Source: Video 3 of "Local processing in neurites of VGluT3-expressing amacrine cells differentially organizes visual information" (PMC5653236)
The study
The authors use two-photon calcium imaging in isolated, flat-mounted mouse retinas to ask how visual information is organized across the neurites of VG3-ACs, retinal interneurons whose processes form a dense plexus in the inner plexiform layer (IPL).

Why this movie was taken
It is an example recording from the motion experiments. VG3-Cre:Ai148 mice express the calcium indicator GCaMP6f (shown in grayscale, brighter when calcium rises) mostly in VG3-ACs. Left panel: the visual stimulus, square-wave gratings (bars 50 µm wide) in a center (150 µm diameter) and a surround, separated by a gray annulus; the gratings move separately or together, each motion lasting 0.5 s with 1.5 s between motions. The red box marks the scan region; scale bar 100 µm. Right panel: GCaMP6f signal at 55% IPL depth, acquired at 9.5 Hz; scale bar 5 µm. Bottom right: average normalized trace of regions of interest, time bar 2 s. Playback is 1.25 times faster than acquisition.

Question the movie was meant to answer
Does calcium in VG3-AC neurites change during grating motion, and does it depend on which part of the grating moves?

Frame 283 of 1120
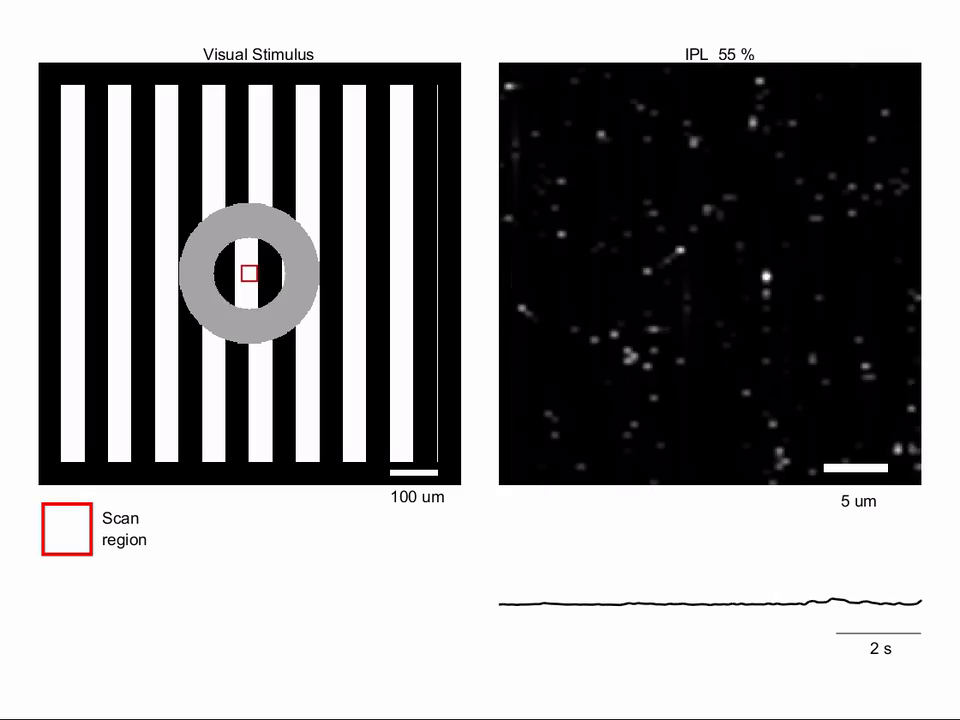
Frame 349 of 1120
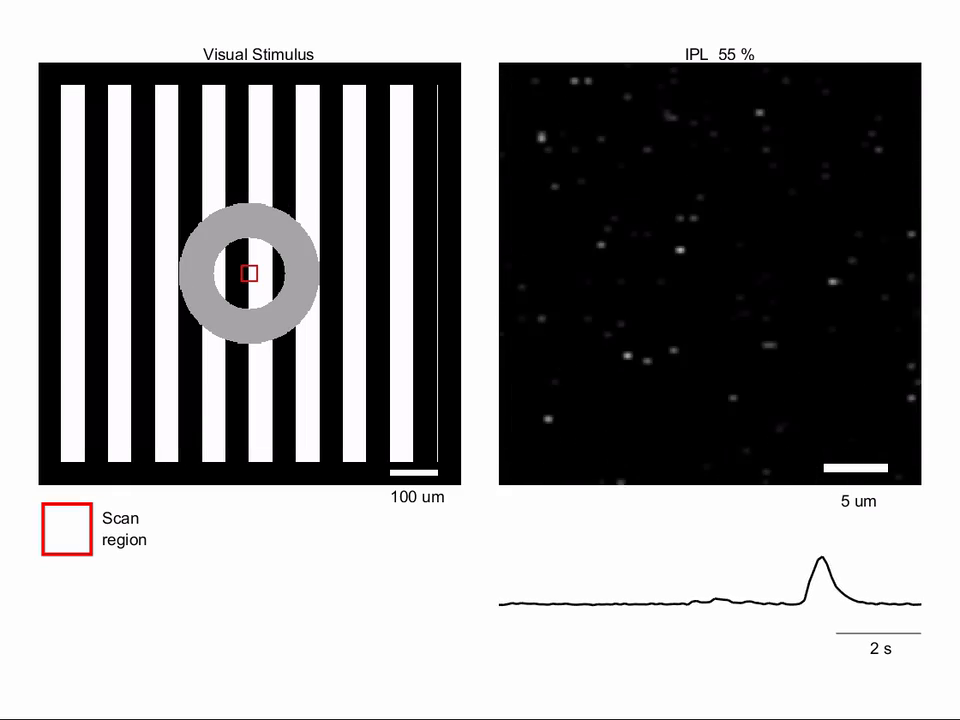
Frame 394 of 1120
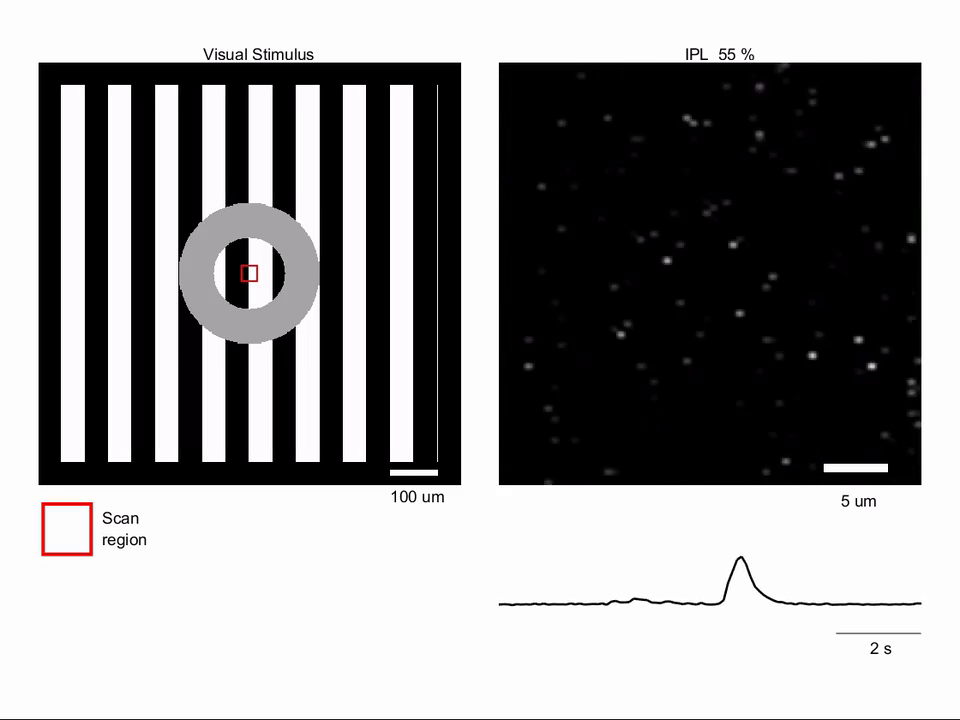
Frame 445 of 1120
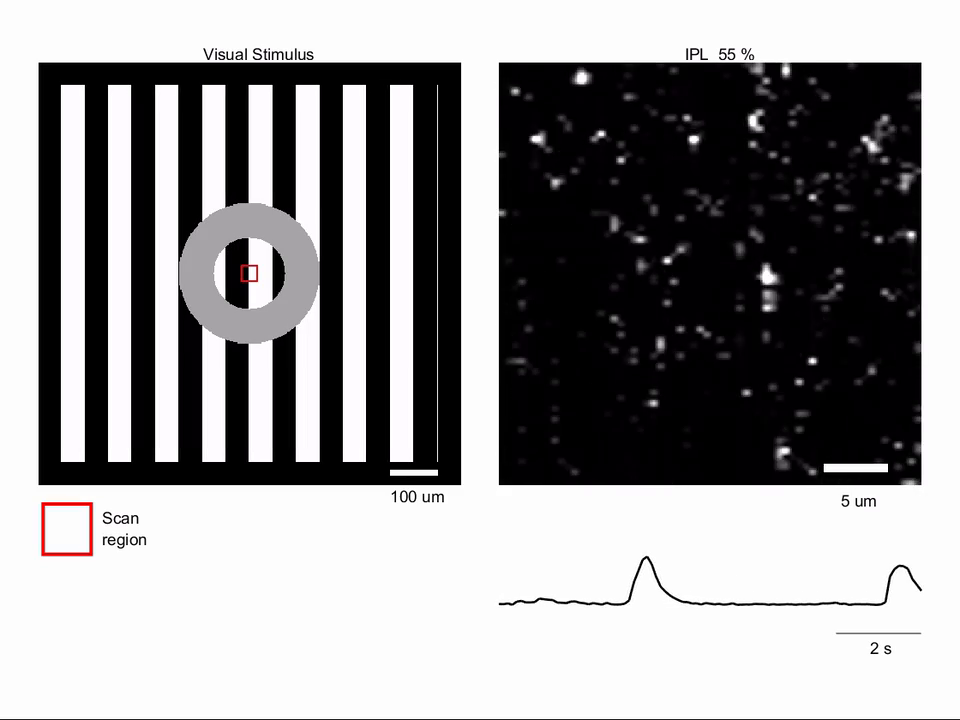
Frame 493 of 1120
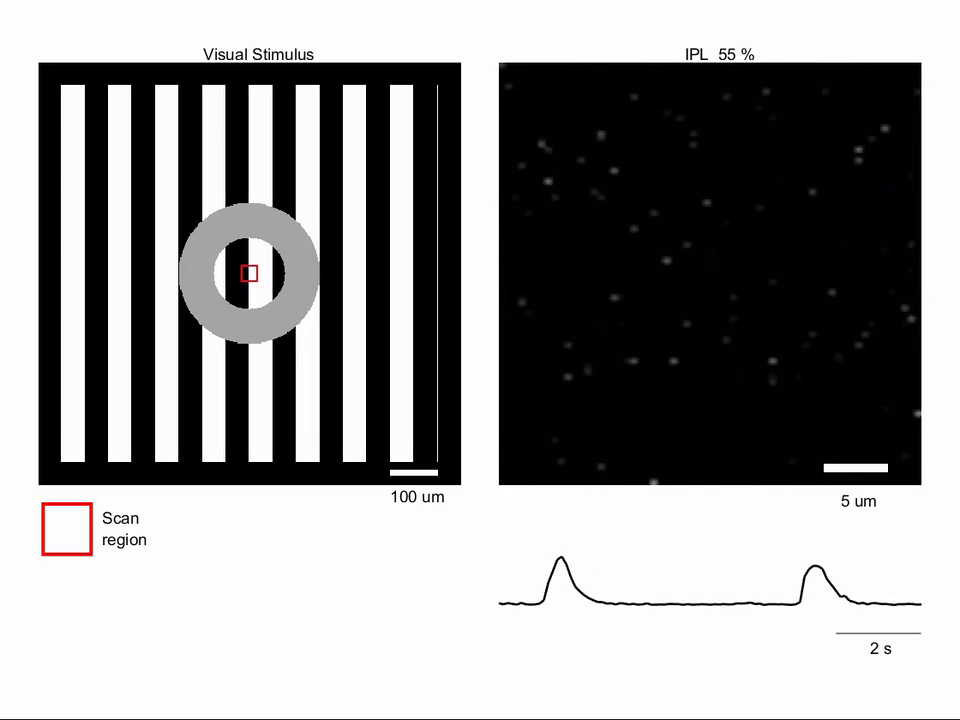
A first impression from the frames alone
Center motion alone raises calcium across the patch; the same center motion with a moving surround leaves it near baseline. Seen: six large synchronized rises, each after center-only bar movement. Five joint rounds (near frames 373, 515, 659, 803, 945) are flat, and the first coincides only with a small hump that began before the bars moved. Six surround-only rounds are flat. Joint rounds lie between successful center responses, so general fatigue is a poor explanation. Inference: the moving surround recruits fast inhibition that cancels local bipolar drive before calcium channels open widely. The near-complete loss of average calcium, not just a partial reduction, is notable because this signal lies close to the release sites.

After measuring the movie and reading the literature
Retinal neurites ignore whole-scene motion, answer local motion
In one recording, fine branches of a mouse retinal interneuron raised calcium in 6 of 6 rounds when only a central pattern moved and stayed within noise in 5 of 6 rounds when the surroundings moved with it, as the source paper itself reports.

Tests of cause come first, because none can be run here: the movie has no randomized order, no drugs, no voltage and no bipolar glutamate signal. It shows selectivity in one field at one depth, not its mechanism.

VG3 amacrine cells are retinal interneurons thought to signal that an object moves against its background. The reader saw neurites respond when the center grating moved alone and stay flat when the surround moved too. That is right, and it is the paper's headline.

Every cycle runs identically: both gratings step forward, the center steps back, then the surround. Patch fluorescence rose in 6 of 6 center-only rounds, to 9.7-19.3 gray levels from about 1. It did not rise measurably in 5 of 6 joint rounds (peaks 1.3-1.8; quiet median 1.6) or in any of 6 surround-only rounds. The average hides no population of responders: 58% of active bins answered center motion reliably, 0.4% joint motion.

Three measurements count against perfect silence. Four of five later joint rounds lean slightly positive (p = 0.10), and their map leans toward the center map (p = 0.064); a residue up to about 2% of the center response is not excluded. The first joint round exceeds every quiet window. Its hump begins about 0.4 s before the bars move, so spontaneous activity is likelier, but the signal grew after motion began and an added response is possible. The display is also heavily clipped, so small rises, or falls below baseline, are hidden.

Order and direction are confounded with condition. Earlier recordings found VG3 cells not direction selective, which makes that rival weak. Neither other movie uses gratings; in Video 1 responses vanish as discs grow, matching Figure 2 and its second supplement.

The mechanism comes from Kim et al. 2015, the nearest other paper, with the same cell and stimulus: excitation prefers center-only motion, inhibition is strong whenever the surround moves, surround inhibition acts before and after the bipolar synapse, and under TTX the cells depolarize to global motion. That it acts likewise in these neurites, by keeping calcium channels shut, is inference.

Figure 4 and its supplement already plot the near-complete loss, at six depths and by region of interest, and the text says neurites 'remained silent', citing this video. Verdict: a real effect, already in the source. Nothing is left as new except one early bump and an uneven decline in one recording.

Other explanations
1. Direction or order confound: joint is always forward and comes about 40 frames (1.6 s) after surround motion ends; center-only is always backward. Against: VG3 somatic responses are not direction selective (n = 9 cells, Kim 2015); 5 of 5 flat joint rounds lie between strong center responses. This movie alone cannot exclude it. About 5%.
2. Fatigue or bleaching: center peak falls from 19.3 to 9.7, but joint is already flat in cycle 2, just before a center peak of 18.1. Below 1%.
3. Small residual joint response hidden by the clipped display: not excluded, up to about 2% of the center response; the paper's heatmaps show faint activity around joint motion in some ROIs. Perhaps 30% that some residue exists; it would soften 'silent', not reverse the contrast.
4. Drift, focus or splicing: shift at most 1.7 px, stable maps. Below 1%.
5. Purely presynaptic loss of excitation: cannot be separated here; Kim 2015 finds both sites.
6. Cycle-1 hump is a joint response: onset precedes motion, so spontaneous activity is likelier, but signal grew from +3.9 to +5.9 after motion, so an added response in 1 of 6 joint rounds is possible, about 30%.

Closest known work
PMC5653236 (source, opened): identical result, with more depths and per-ROI statistics.
PMC4467229 (Kim 2015, opened), the nearest other paper: same cell type and same global / center / surround grating paradigm; somatic voltage and currents instead of neurite calcium; supplies the mechanism, TTX and absence of direction selectivity.
PMC10997783 (2024, opened): VG3 subcellular calcium plus connectomics; takes surround-motion inhibition as established.
PMC13488909 (2026, opened): TH2 wide-field amacrine cells supply surround inhibition to W3 ganglion cells under global motion; different target.
PMC10796971, PMC9513071, PMC9512824 (openings only): bipolar-level center-surround effects.
Left as new about the finding: nothing.

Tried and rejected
Reliable joint responders: 0.4% of 894 active bins, quiet windows 0%. Joint change in active bins and map resemblance to center: p = 0.10 and 0.064, not established but leaning positive. Peak-based preference index: joint median 0.72, surround 0.74, no-stimulus windows 0.75, so on this clipped display the index sits at its noise ceiling and cannot rank residual responses; only 31% of bins exceed 0.8 for joint, against 39% for no stimulus, so I could not reproduce the paper's >70% from the movie. Negative surround-only change (down to -2.4) is the decay of the center transient, not suppression below baseline. Drift rejected. The hump as purely motion-evoked rejected on onset time.

